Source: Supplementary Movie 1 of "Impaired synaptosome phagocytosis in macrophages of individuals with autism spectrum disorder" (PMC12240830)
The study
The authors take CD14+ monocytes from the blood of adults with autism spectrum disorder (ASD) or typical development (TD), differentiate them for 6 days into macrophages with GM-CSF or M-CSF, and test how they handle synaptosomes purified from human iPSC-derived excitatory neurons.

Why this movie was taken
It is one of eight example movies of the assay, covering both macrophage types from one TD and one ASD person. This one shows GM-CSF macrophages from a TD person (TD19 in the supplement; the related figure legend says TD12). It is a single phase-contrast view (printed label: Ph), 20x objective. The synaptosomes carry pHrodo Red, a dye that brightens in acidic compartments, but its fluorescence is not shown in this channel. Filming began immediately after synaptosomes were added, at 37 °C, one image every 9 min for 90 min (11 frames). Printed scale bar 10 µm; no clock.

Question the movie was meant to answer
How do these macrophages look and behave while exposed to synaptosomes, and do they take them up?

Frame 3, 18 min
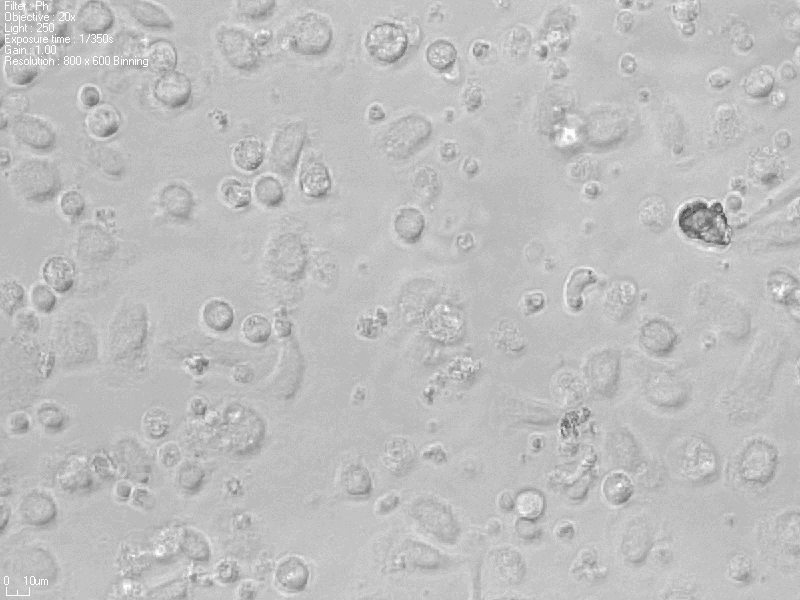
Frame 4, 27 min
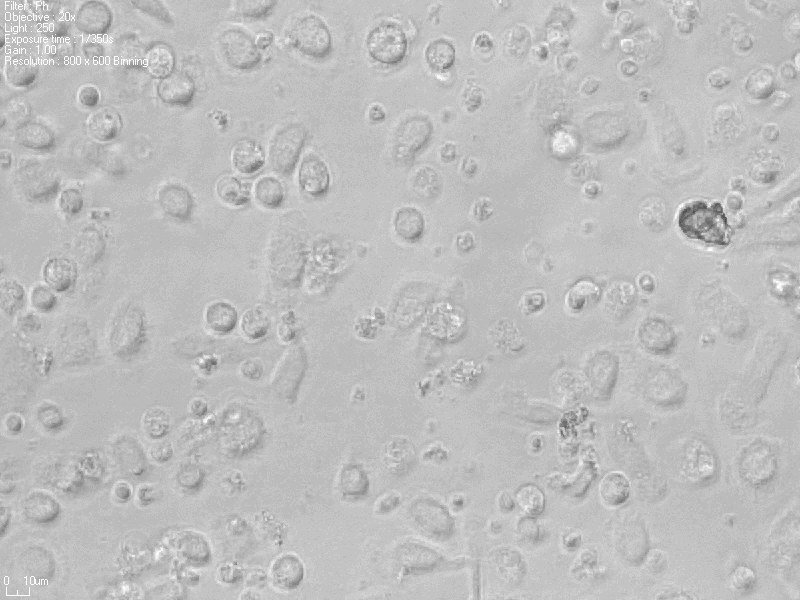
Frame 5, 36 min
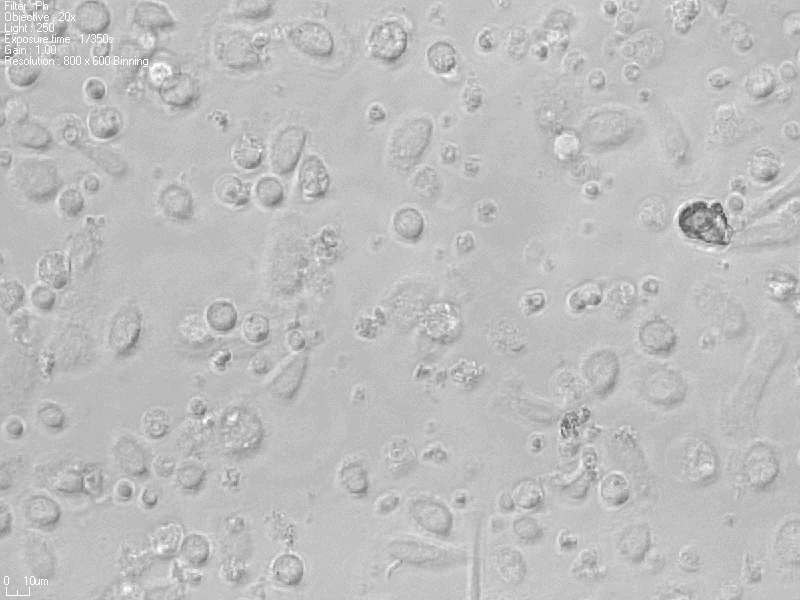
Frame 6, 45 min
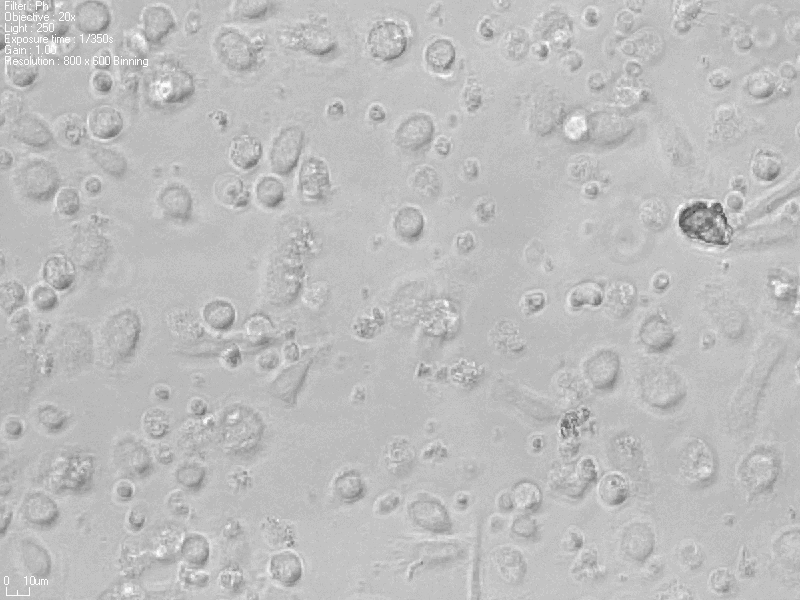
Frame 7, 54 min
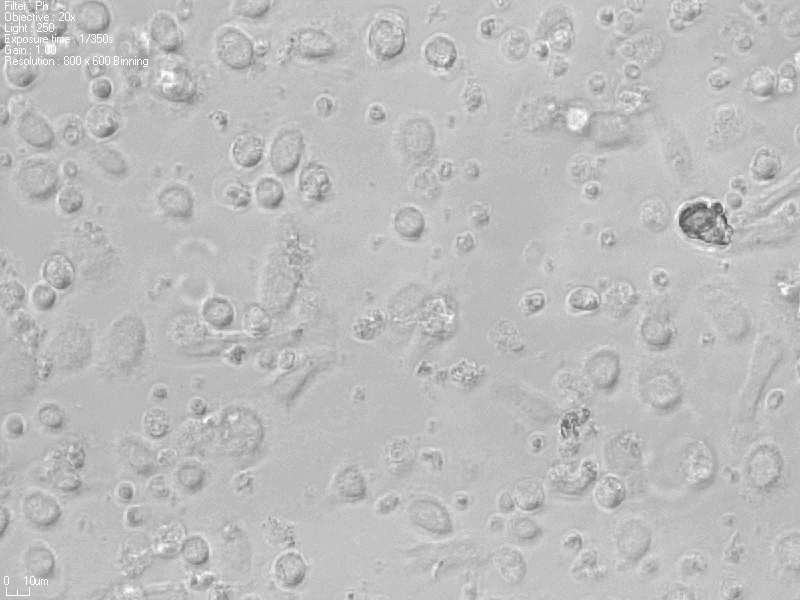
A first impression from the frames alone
Elongated macrophages converge on the dark mass; one advances until its tip touches it. Seen: two or more long, flat cells lie with one end at the dark mass from about 9-18 min onward. A separate faint spindle above the mass is short of it at 18 min, has a thin curved edge ahead of its tip at 27-36 min, and reaches the mass by 81-90 min. Most other cells stay round, so polarised cells are concentrated here. Inference: the mass may act as an attractant or adhesive anchor (dead aggregate, foreign particle or trapped synaptosomes). The notes describe the mass but not these cells. Macrophage recruitment to large particles is known; whether it happens here is not shown. The mass may instead have settled where adherent cells already were.

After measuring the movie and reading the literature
Macrophage slowly stretches until it touches a clump
One human immune cell slowly stretches about 25 micrometres until its tip meets a motionless dark clump, but two cells far from any dark clump stretch as far and another clump drew none, so attraction is not shown.

The tests that could show a cause (inert particles, a dish without synaptosomes, shorter intervals, blind scoring) cannot be run on these files. What follows separates what is seen from what is untested.

Seen: a jagged dark body about 19 µm across stays still among GM-CSF macrophages. One faint, flat cell lengthens toward it. Its tip is 26 µm away at 9 min, 15 µm at 45 min and about 1 µm at 90 min, within the body's optical halo (read by eye). A thin edge, probably a lamella, runs ahead of it from 18 min. The rear barely moves. Two more flat cells lie against the body's other side, clear from 18 min, but their arrival is not seen. So three of 13 elongated cells that I marked end at this body and one of the three is seen approaching; one ends at a second body and nine touch neither. "Converge" is too strong.

Untested: why. Evidence against attraction is as follows. Two cells 100-170 µm from either body also extend about 30 µm, and one then pulls back. The cell at the second body lengthens away from it. The nine other cells do not point at the nearest body (mean angle 51 degrees, p = 0.76), though few are close enough to tell. A similar body in Movie 3 gathers no elongated cell, though those are M-CSF cells. Movie 5 has many spindles without such a body.

Evidence against my reading: the approach is steady, and three contacts at one body are rare under random placement, at 0.33% or less of positions. But the site was chosen after viewing, the cells were marked by hand and they cluster; and the excess fits attraction, adhesive holding or prior adjacency equally.

The matched red movie shows the body dimly lit from the first frame and following the background, so it neither acidifies visibly nor is identified.

The macrophages were replated on glass 1 h before the assay. My best explanation is chance encounter while spreading, perhaps with holding after contact (inference, about 0.6).

Fig. 1B prints this field with the body unmarked; no figure or supplementary figure plots this behaviour. Macrophage protrusions at objects too large to swallow are known, for example on dead adipocytes. What remains new is one tracked approach to an unidentified object.

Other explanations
1) Local attraction (signal from dead-cell or synaptosome material): about 0.15. For: steady approach in one cell and excess contacts. Against: two matched extensions elsewhere, outward lengthening at the second mass, no alignment among the nine non-contacting cells, none recruited in Movie 3.
2) Adhesive anchor after chance contact: about 0.2. For: contacts persist, the lower cell shortens toward the mass, and the second mass keeps its cell close; excess contacts. Against: does not explain the approach before contact; the mass does not move.
3) Mass settled onto cells already there: possible for the two fan cells only. Movie 3 shows such settling. Excluded for the spindle, which starts 26 µm away.
4) Drift, focus or display artefact: below 0.02.
Note on the red channel: the mass averages 25-35 grey levels against background 19-27, is visible at 0 min and follows the background. No evidence for an acidifying clump; autofluorescent debris fits at least as well (inference).

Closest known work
PMC4878183 (opened by search terms), nearest: macrophages put with dead adipocytes too large to engulf extend membrane and F-actin-rich protrusions at the contact (60 min example) and form acidic extracellular compartments. Same: macrophage protrusions at an object too large to swallow. Differs: known dead-cell target, mostly mouse cells; here the mass is unidentified and no compartment is resolved. What is left as new: one tracked approach before contact, in a synaptosome assay, n = 1.
Abstract only, not opened: PMC4813320 (lysosomal synapse on aggregated LDL); PMC12997214 (microglial digestive exophagy of large amyloid aggregates); PMC13061319 (mouse macrophages migrate toward C5a); PMC11595184 (rounded and elongated macrophage shapes).

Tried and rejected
Drift or focus as the cause: rejected.
Red brightening as evidence of acidification: rejected.
Phase-contrast activity by distance from the mass: 4.78 at 2-8 µm, 3.64 at 8-15 µm, 4.15 beyond 80 µm; no graded excess, the inner ring includes halo and contacting cells, no positive control was run, so no weight.
Automated dark-mass detection also picked dark spots on ordinary cells, so used only as a guide.
Axis alignment beyond contacting cells: not found, but with n = 9, and only three of them within 60 µm (mean 40 degrees, p = 0.38), it has little power.
My earlier statement that about ten of 13 elongated cells lie elsewhere is corrected to nine. The first contact criterion missed the lower fan cell.
Angle statistics across all eight movies: not run, too few comparable masses.

